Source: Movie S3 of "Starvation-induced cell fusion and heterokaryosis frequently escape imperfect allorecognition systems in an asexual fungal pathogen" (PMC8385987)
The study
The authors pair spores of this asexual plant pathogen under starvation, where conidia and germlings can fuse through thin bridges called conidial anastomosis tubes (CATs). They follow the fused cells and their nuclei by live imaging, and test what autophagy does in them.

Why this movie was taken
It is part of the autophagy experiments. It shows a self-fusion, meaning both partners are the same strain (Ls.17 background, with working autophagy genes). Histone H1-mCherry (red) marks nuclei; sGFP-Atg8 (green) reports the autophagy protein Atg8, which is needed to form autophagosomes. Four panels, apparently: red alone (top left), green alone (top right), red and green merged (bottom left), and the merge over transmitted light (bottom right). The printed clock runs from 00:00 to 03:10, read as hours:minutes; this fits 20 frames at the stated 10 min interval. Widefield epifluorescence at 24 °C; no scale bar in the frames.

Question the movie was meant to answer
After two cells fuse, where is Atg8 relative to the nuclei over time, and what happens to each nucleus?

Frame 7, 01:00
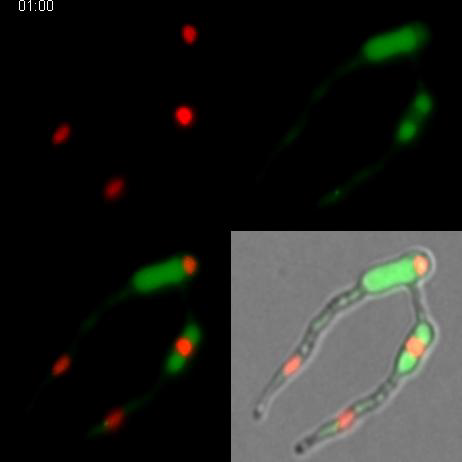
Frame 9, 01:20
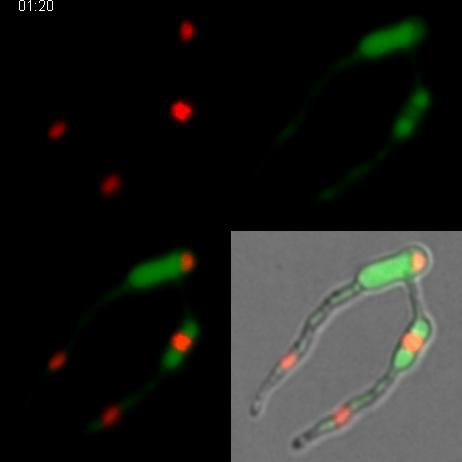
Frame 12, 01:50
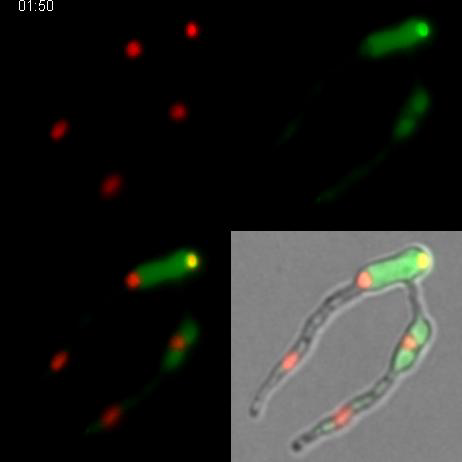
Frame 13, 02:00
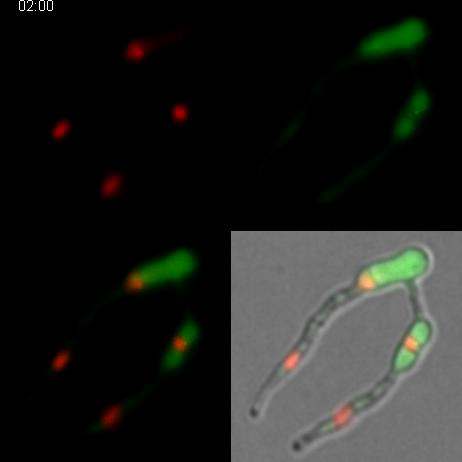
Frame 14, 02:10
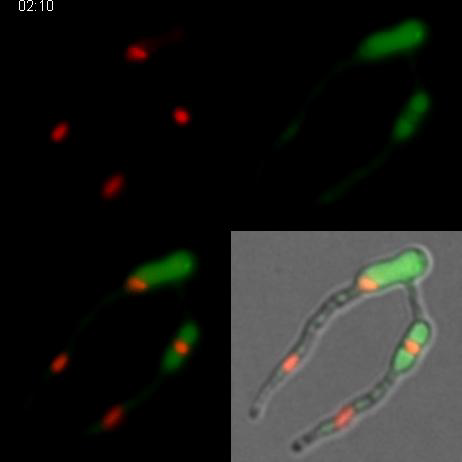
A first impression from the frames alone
The resident nucleus compacts in the same 10 min interval as the partner's mitosis, before Atg8 covers it. Seen: at 01:20 the resident nucleus is broad. At 01:30 it is narrower and brighter at its peak with about the same total H1-mCherry (notes), the same frame in which the lower nucleus has become two. No Atg8 structure lies on it until 01:50, and no fifth nucleus is inside its conidium until 01:40. Both germ-tube nuclei, probably behind septa, do not compact. Known: in fused cells, mitotic cytoplasm can force an interphase nucleus to condense prematurely. Inference: mitotic activity from the donor may pass through the bridge and condense an unreplicated resident (it carried about half the donor's H1-mCherry), leaving it defective and marked for autophagy. This would link donor mitosis to recipient nuclear death without any self/nonself recognition. Squeezing by the vacuole or a focus change are simpler rivals.

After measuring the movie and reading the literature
Doomed nucleus shrinks as its partner divides
In one fused pair of fungal spores (1 of 1 measured), the nucleus about to be destroyed lost about 40% of its apparent area in the ten minutes in which its partner's nucleus divided and before its final covering by the autophagy protein Atg8, but whether the division caused this is untested.

What is untested comes first. Whether partner division causes the doomed nucleus to shrink cannot be decided here: there is one event at ten-minute sampling, no z-stack, no cell-cycle reporter, and the only autophagy-null fusion movie is ambiguous.

What is seen, in 1 of 1 fused pair: the resident nucleus keeps a fitted area of 22.7-27.7 px^2 for nine frames (two identical), then measures 15.9, 15.3 and 17.1 at 01:30-01:50, with total histone signal conserved. Two of two germ-tube nuclei show no such step. The donor becomes two bodies in the same interval. Raw half-maximum areas are noisier: a dim dip to 95 at frame 6. Both axes shrink and the vacuole edge retreats, which argues against in-plane squeezing.

The first reader's statement that no Atg8 lay on this nucleus before 01:50 is wrong. A bright ring overlaps or abuts it at 00:20, marked in the authors' Fig. 6a. If it targeted this nucleus (inference), selection preceded the division by 70 minutes. The final coat does come after the shrinkage.

Evidence about cause is divided. Against mitotic spill-over: the donor has finished by 01:30, yet the resident stays smaller than either daughter until it is lost. In delta-atg1 S4 the resident is spread, not compact, in the division frame (0 of 1). For it: S4's resident sharpens 20-40 minutes later, beyond its pre-division range in peak and half-maximum area, although similar sharpness recurs without division; and 108 of 112 degradation cases in self-pairings follow division and migration. In wild-type S6, a small bright nuclear body, compact in five of eight frames, precedes loss without any fusion partner, but after its own cell's division.

I lean (45%) to early degradative condensation of a nucleus already chosen, over mitotic spill-over (18%), pressure or squeezing (15%) and focus (10%).

Fig. 6a shows the small nucleus at 80' with an arrowhead; no passage I read discusses it. Figs 2, 6 and S4 were opened. The nearest paper I opened, on Aspergillus oryzae, shows Atg8 rings round intact-looking nuclei and shrunk nuclei inside vacuoles of a mutant. What is left as new is shrinkage before the final Atg8 coat, in one fused pair. A decisive test is 1-min confocal stacks with a cell-cycle reporter in many wild-type and delta-atg8 pairs.

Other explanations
(1) Premature condensation by mitotic activity from the donor (first reader), about 18%. For: same interval in 1 of 1; continuous bridge; H1 ratio about 0.5; no fifth nucleus in the recipient yet at 01:30, so nuclear number alone had not changed there; 108 of 112 self-pairing removals follow division and migration; in S4 the resident's half-maximum area at frames 16-17 (185, 193) is the lowest of 30 frames and below the pre-division range (238-508), with peaks 163-181 at frames 15-16 against a pre-division maximum of 154. Against: by 01:30 the donor has finished division yet the resident stays small for 20 more min, smaller than either daughter; Atg8 contact predates mitosis; at S4 frame 13, the division interval, the resident is more spread (rms 8.94 vs 7.2-8.5 before; top-100 share 0.17); similar S4 sharpness recurs at frames 27-28 (share 0.27, 0.26) with no division, so focus may explain it. The 2 of 2 germ-tube negatives tell little if septa isolate them (septa not visible here).
(2) Vacuole squeeze or pressure change, about 15%. For: vacuoles merged and the nucleus moved to the tip at frames 6-7 and moved again at frame 10. Against: no area change at frame 7; both axes shrink; the vacuole edge retreats (-6 px vs -1 to +1). Lengthening along z cannot be seen.
(3) Focus or axial movement, about 10%: would also conserve total signal. Against: eight independent broad and three narrow frames, germ-tube controls stable.
Remainder, about 12%: chance timing of some other process.

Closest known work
NEAREST: PMC3004950 (opened by passage), Aspergillus oryzae. Same: Atg8 crescents become rings round whole nuclei, ring vanishes, histone disperses in the vacuole; in delta-atg15, shrunk nuclei lie in vacuoles. Differs: ringed nuclei look intact and shrinkage is reported after uptake; no fusion or partner mitosis. Left as new: shrinkage before the final Atg8 coat, in one fused pair. PMC8139932 (opened by passage), V. dahliae, same group: migration follows division in 34 observed cases; one nucleus degraded 10 min to 3 h later, in some cases; no compaction in the passages read. PMC3271119 (opened by passage), Colletotrichum: mitosis in one fused partner, not necessarily both; no condensation in the passages read. PMC4383479 (opened by passage), Epichloe: nuclei coexist; cites resident degradation in F. oxysporum. PMC2829475 (abstract opening only), Tetrahymena: parental macronucleus eliminated with apoptotic nuclear events inside a large autophagosome. The F. oxysporum nuclear-dynamics paper was not found in the open collection (the id I guessed in a check was unavailable), so it is untested. Searches for premature condensation in fused fungal cells found none.

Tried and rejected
Clipping as the cause of brightening (clipped-pixel fits and the later half-maximum areas agree). Exposure jump or global refocus (2 of 2 germ-tube nuclei show no size step). In-plane squeeze (both axes shrink, vacuole edge retreats). S4 as a clean autophagy-null control: out of focus, illumination drops at frames 4 and 7 (about 20k from 43-62k), and its post-division sharpening at frames 15-18 exceeds the pre-division range in peak and half-maximum area, so it neither refutes nor supports. My earlier statement that this lay within the fluctuation range was wrong and is withdrawn. S5: not measured. S1 and S2 not opened.

